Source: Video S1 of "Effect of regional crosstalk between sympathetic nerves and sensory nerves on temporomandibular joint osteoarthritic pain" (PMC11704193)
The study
The authors study pain in temporomandibular joint osteoarthritis in mice and, in cell culture, test whether sympathetic nerves and the transmitter norepinephrine (NE) act on sensory neurons. Sensory neurons are trigeminal ganglion neurons (TGN) taken from newborn (1-5 days) Sprague-Dawley rats.

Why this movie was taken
It is the TGN group, cultured trigeminal ganglion cells without NE or prostaglandin E2 (PGE2), filmed as the comparison for three other movies (TGN+NE, TGN+PGE2, TGN+NE+PGE2). It is live-cell calcium imaging in a single panel: green is the calcium signal, taken to be brighter when calcium inside the cell rises. The main text does not name the dye, and does not say whether a vehicle was added during this recording. The file has 100 frames, of which about 20 are distinct; frame interval and total time are not given. No clock or scale bar is visible in the first and last frames. The text does not identify individual cells in the field.

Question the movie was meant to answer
What does the calcium signal of these cells do over time without added NE or PGE2?

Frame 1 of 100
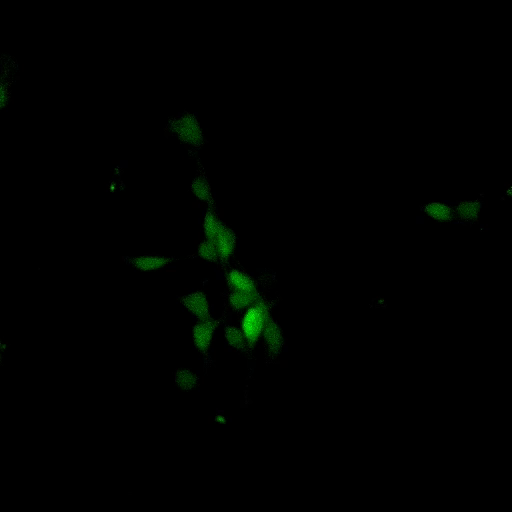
These are trigeminal ganglion cells from newborn rats, the ganglion whose sensory neurons carry pain signals from the jaw joint. At rest, a neuron keeps its cytosolic calcium very low, around 100 nM in most cells, by pumping it out across the plasma membrane and into the endoplasmic reticulum. Firing lets calcium in through voltage-gated channels, and Gq-coupled receptors release it from internal stores. From other work, NE can reach that store pathway through alpha-1 receptors, while PGE2 mainly sensitises nociceptors through EP receptors and cAMP. Here neither is added, so the recording tests how much calcium activity the cells generate on their own.

The cells start with a low to moderate calcium signal that fills their bodies, and they sit in a loose chain joined by faint, thin processes, with a few cells lying apart. One oval cell in the lower cluster is clearly brighter than its neighbours. It may have higher calcium, but more dye or a thicker cell body would look the same in a single frame; only change over time can separate these. Many cells are spindle-shaped or tapered, so some may be Schwann cells or satellite glia, which commonly accompany neurons in ganglion cultures, though no marker here identifies them.

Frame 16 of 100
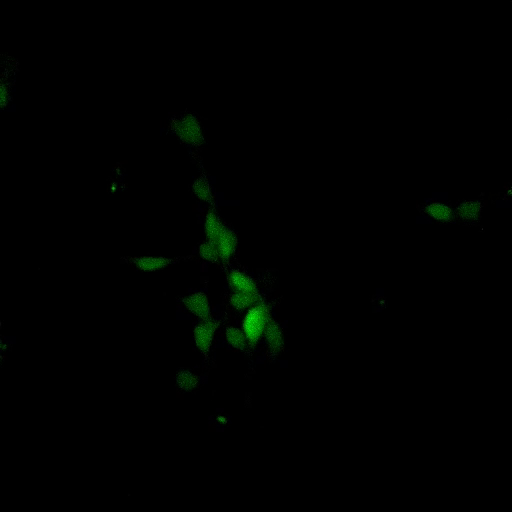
Most cells hold close to their resting calcium level through this interval, while the small cell beside the bright oval cell probably lets its calcium drift up. It brightens by roughly 15% while most other cells dim by about 5%, and the rise covers its whole body, so a slight shift of the field is not enough to explain it. A small change in that one cell's height could still contribute. The cell on the oval cell's other side dims by about 7%, little more than the shared dimming.

No cell body flashes, and no rise passes along the chain, so leak into the cytosol and pumping out of it stay nearly matched in most cells. Some activity would not be surprising at this age: in intact neonatal mouse trigeminal ganglia about 12% of neurons fire spontaneously at 4-6 days, against under 2% in adults (PMC9522796).

The bright oval cell dims only as its neighbours do, so it was not caught at the peak of a brief transient. Heavier dye loading, a thicker body or lastingly higher calcium all still fit. Because the frame interval is unknown, single-spike calcium rises could have been missed.

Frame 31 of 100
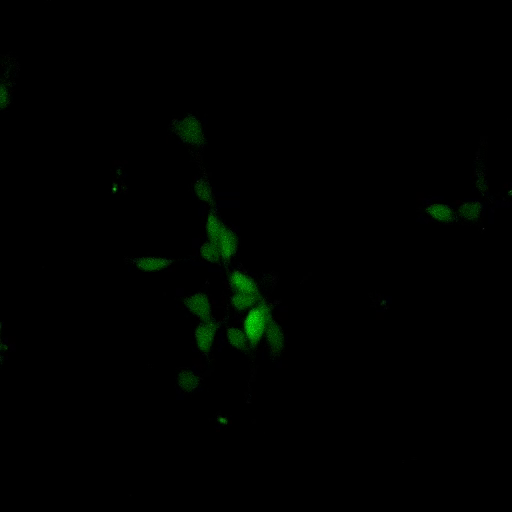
Most cells in the chain and cluster still hold calcium near their starting level, with no flash in any cell body and no coordinated rise between neighbours. The small cell beside the bright oval cell dips briefly and then regains its raised level, so its earlier brightening has lasted. That favours a sustained, modest calcium rise in this one cell over passing noise. The oval cell it touches does not follow, so the change has not spread to it. The oval cell stays bright, so if its calcium really is raised, the rise is sustained and not a spike.

The new feature lies apart from the chain. Beside the isolated pair of cells, a faint, elongated structure appears only at the end of the interval, where nothing was visible before. It is brightest at its end nearest the pair and tapers away from it. It could be a thin cell or process whose resting signal was too weak to see and whose calcium is now rising. Loose material drifting into focus would look much the same. If it is a calcium response, it should stay in place and brighten or fade there; the pair next to it does not respond.

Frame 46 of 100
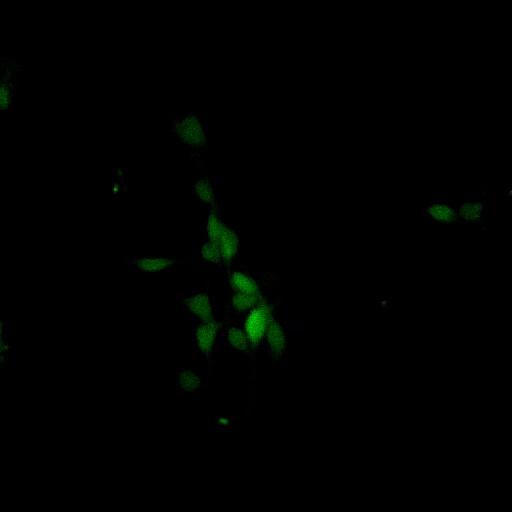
The elongated cell on the outer side of the bright oval cell probably begins a slow calcium rise in this interval. It dims slightly at first with the rest, then brightens by about a quarter by frame 46 while most cells keep dimming. All parts of its body brighten together and its outline keeps its size, which fits calcium better than a shift of the field, although a change in this cell's own height cannot be excluded. The oval cell it touches does not rise, so nothing visibly spreads to it. Such a slow climb is unlike the quick jump expected from a burst of spikes; slow entry or store release could produce it.

The small cell on the oval cell's other side stays above the shared trend. Elsewhere several cells, including the oval one, dim together, as dye bleaching or loss would make them do.

The faint structure beside the isolated pair fades in place, falling to about a third of its brightness at each new image until it is barely detectable. Pumps clearing calcium from a thin process would give this steady fading without movement. Loose material leaving focus remains possible, and the adjacent pair shows no matching rise.

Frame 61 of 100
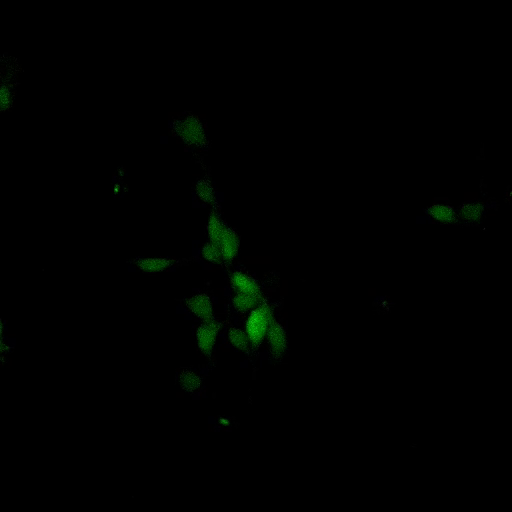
Two cells beside the bright oval cell now go separate ways. The elongated cell on its outer side keeps its raised signal, which rises slightly further and then levels off, so calcium entry or release is probably balanced by clearance at a higher level. The small cell on the other side loses about an eighth of its signal, mostly at the end of the interval and well beyond the shared dimming. It is probably coming down from its earlier modest rise. Because one falls while the other holds, a common focus change cannot explain both, and the two cells do not seem to share one calcium signal.

The other cells stay near resting calcium, with no flash in any cell body and no rise passing along the chain. Without added NE or PGE2, contact between neighbours is not producing visible coordinated activity, although brief events between the sampled frames could be missed.

The bright oval cell dims a little more than most but remains the brightest in the cluster. Bleaching may explain this, and a small real fall in calcium would look the same.

The faint structure beside the isolated pair does not brighten again, and the pair stays steady.

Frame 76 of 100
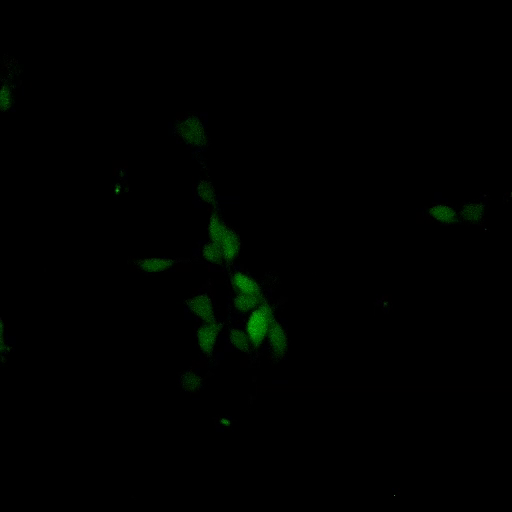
The elongated cell on the outer side of the bright oval cell still holds its raised signal, dimming no more than the other cells do. Its probable calcium rise is therefore a plateau that has lasted across many images, and not a transient already running down. A plateau needs continued entry or release, because pumps would otherwise bring calcium back toward rest.

The small cell on the oval cell's other side falls by a further tenth or so and then steadies near the shared trend, as it would if its calcium had returned to rest. The rounded cell lying apart also dims, but it is faint and its signal fluctuates, so its fall is less certain. Most other cells dim by only about 6%, and cells that do not touch do so together, which fits gradual dye bleaching or loss. A small shared fall in calcium is still possible, as a single-wavelength signal cannot exclude it.

No cell body flashes, and no rise passes along the chain, within the cluster or between the isolated pair. The oval cell remains the brightest, and the faint structure beside the pair is still absent.

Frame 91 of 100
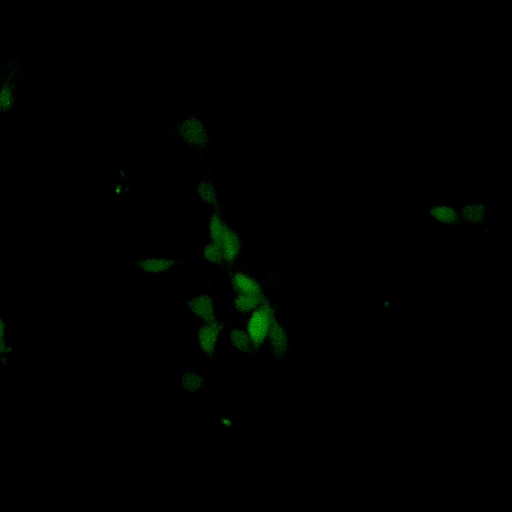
The elongated cell on the outer side of the bright oval cell loses about a quarter of its signal in this interval, while most cells dim by only about 2%. It thereby returns to the level expected from the shared dimming, as if its slow calcium rise has ended and pumps have cleared the excess. The whole body fades together. Its edge looks slightly softer partway through but is as sharp as before by the end, when it is dimmest, so blur does not account for the fall. A change in this cell's height alone is still possible. The decline is spread over several images, slower than a brief spike-driven transient would need.

The oval cell it touches dims only slightly and remains the brightest, and the small cell on the other side holds steady. The recovery is therefore confined to one cell, as the rise was.

The other trigeminal cells stay near resting calcium, with no flash in any cell body and no rise passing along the chain, the cluster or the isolated pair. Events between sampled frames could be missed. The faint structure beside the pair has not returned.

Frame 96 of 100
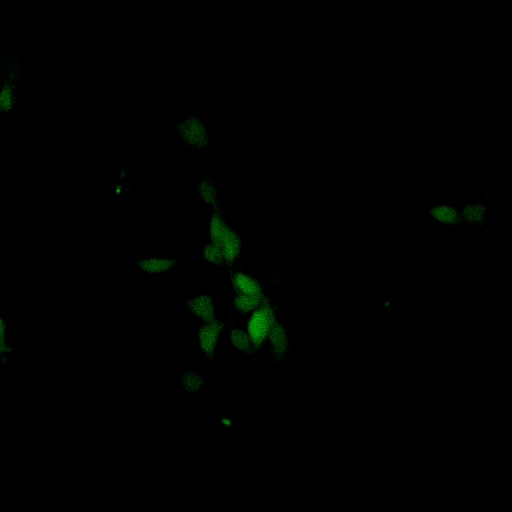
The trigeminal cells are near resting calcium at the end of the recording: no cell body flashes, and no rise passes through the chain, the cluster or the isolated pair. The elongated cell beside the bright oval cell does not clearly fade further than its neighbours, so its calcium appears to have settled back to rest after its slow rise. The oval cell keeps its lead, dimming only as the others do.

Across the recording, most cells show steady calcium without added NE or PGE2, but the culture is not entirely silent. Two cells beside the oval cell each showed a slow, modest rise and recovery at different times, and the structure beside the pair appeared once. The treated groups should therefore be compared with a low level of spontaneous change and not with zero. Quiet cells are also not necessarily responsive ones: nothing in these frames, such as a potassium-evoked rise, shows that these cells can respond or which are neurons. Brief transients between sampled frames remain possible.

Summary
Trigeminal sensory neurons at rest keep cytosolic calcium low, because pumps at the plasma membrane and in the endoplasmic reticulum offset its leak. Firing or receptor-driven store release would raise it. This culture received no NE or PGE2, and most of its cells showed only a slow shared dimming, about a quarter of their signal from frame 1 to frame 96. No cell body flashed and no rise passed along the chain. Bright specks between the cells kept nearly all their brightness, so dye bleaching or loss in the cells fits better than failing illumination. A shared calcium fall cannot be excluded.

Two cells touching the brightest, oval cell departed from this trend. The small one rose early, stayed about 20-30% above the trend until frame 56, and was near it again by frame 71. The elongated outer one rose by nearly 30% between frames 36 and 51, held until frame 76 and was back on the trend by frame 91. The oval cell between them did not rise. These are probably slow calcium changes in single cells.

A faint, elongated structure beside the isolated pair appeared at frame 31 and faded in place by frame 46. It could be a brief calcium rise in a thin process, or material passing through focus. The frame interval is unknown, so none of these times can be converted to seconds.

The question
Without added NE or PGE2, calcium in most cell bodies stays nearly flat on a downward drift, with low-level, uncoordinated changes in a few places. Frames 11 to 56 show the small cell raised; frames 36, 51, 76 and 91 show the outer cell rise, hold and recover. The two swap brightness order on the way. In the companion movies, by contrast, many cells brighten together from about frame 21: briefly and modestly with NE, and severalfold in the typical cell with PGE2 or with both. No such shared response occurs here.

The movie answers the question partly. It has 20 distinct images, so brief transients could be missed. A single-wavelength signal cannot fully separate calcium from bleaching or from one cell changing height. Nothing here shows which cells are neurons or whether they can respond, and one field cannot represent the whole culture.

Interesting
1. The outer cell's slow rise and recovery is the clearest spontaneous change in a cell body. I am fairly confident that its signal changed and moderately confident that calcium was the cause. Neonatal mouse trigeminal neurons can be spontaneously active, and chelating external calcium blocks it (PMC9522796). Repeating the recording with a ratiometric dye such as Fura-2, then removing external calcium, would test whether this rise is real and needs calcium entry.

2. Many cells are tapered or spindle-shaped, so some may be Schwann cells or satellite glia and not neurons. In similar rat cultures potassium gave a rapid transient in neurons but a delayed, more sustained rise in glia (PMC12034302), so the slow time course here could be glial. This is a low-confidence guess. It matters because glia might also contribute to the NE response. Staining the same field for βIII-tubulin and for S100 or SOX10, with a potassium pulse at the end of imaging, would tell them apart.

3. The oval cell stays brighter than its touching neighbours. It could hold higher resting calcium, more dye or a thicker body. I am confident the difference persists but not of its cause; a ratiometric dye would remove most effects of loading and thickness.

4. The faint structure near the pair may be a process whose calcium rose alone. It fades without moving, which favours this slightly, but confidence is low. Faster imaging with a calcium-insensitive membrane label would show whether a process is there throughout.

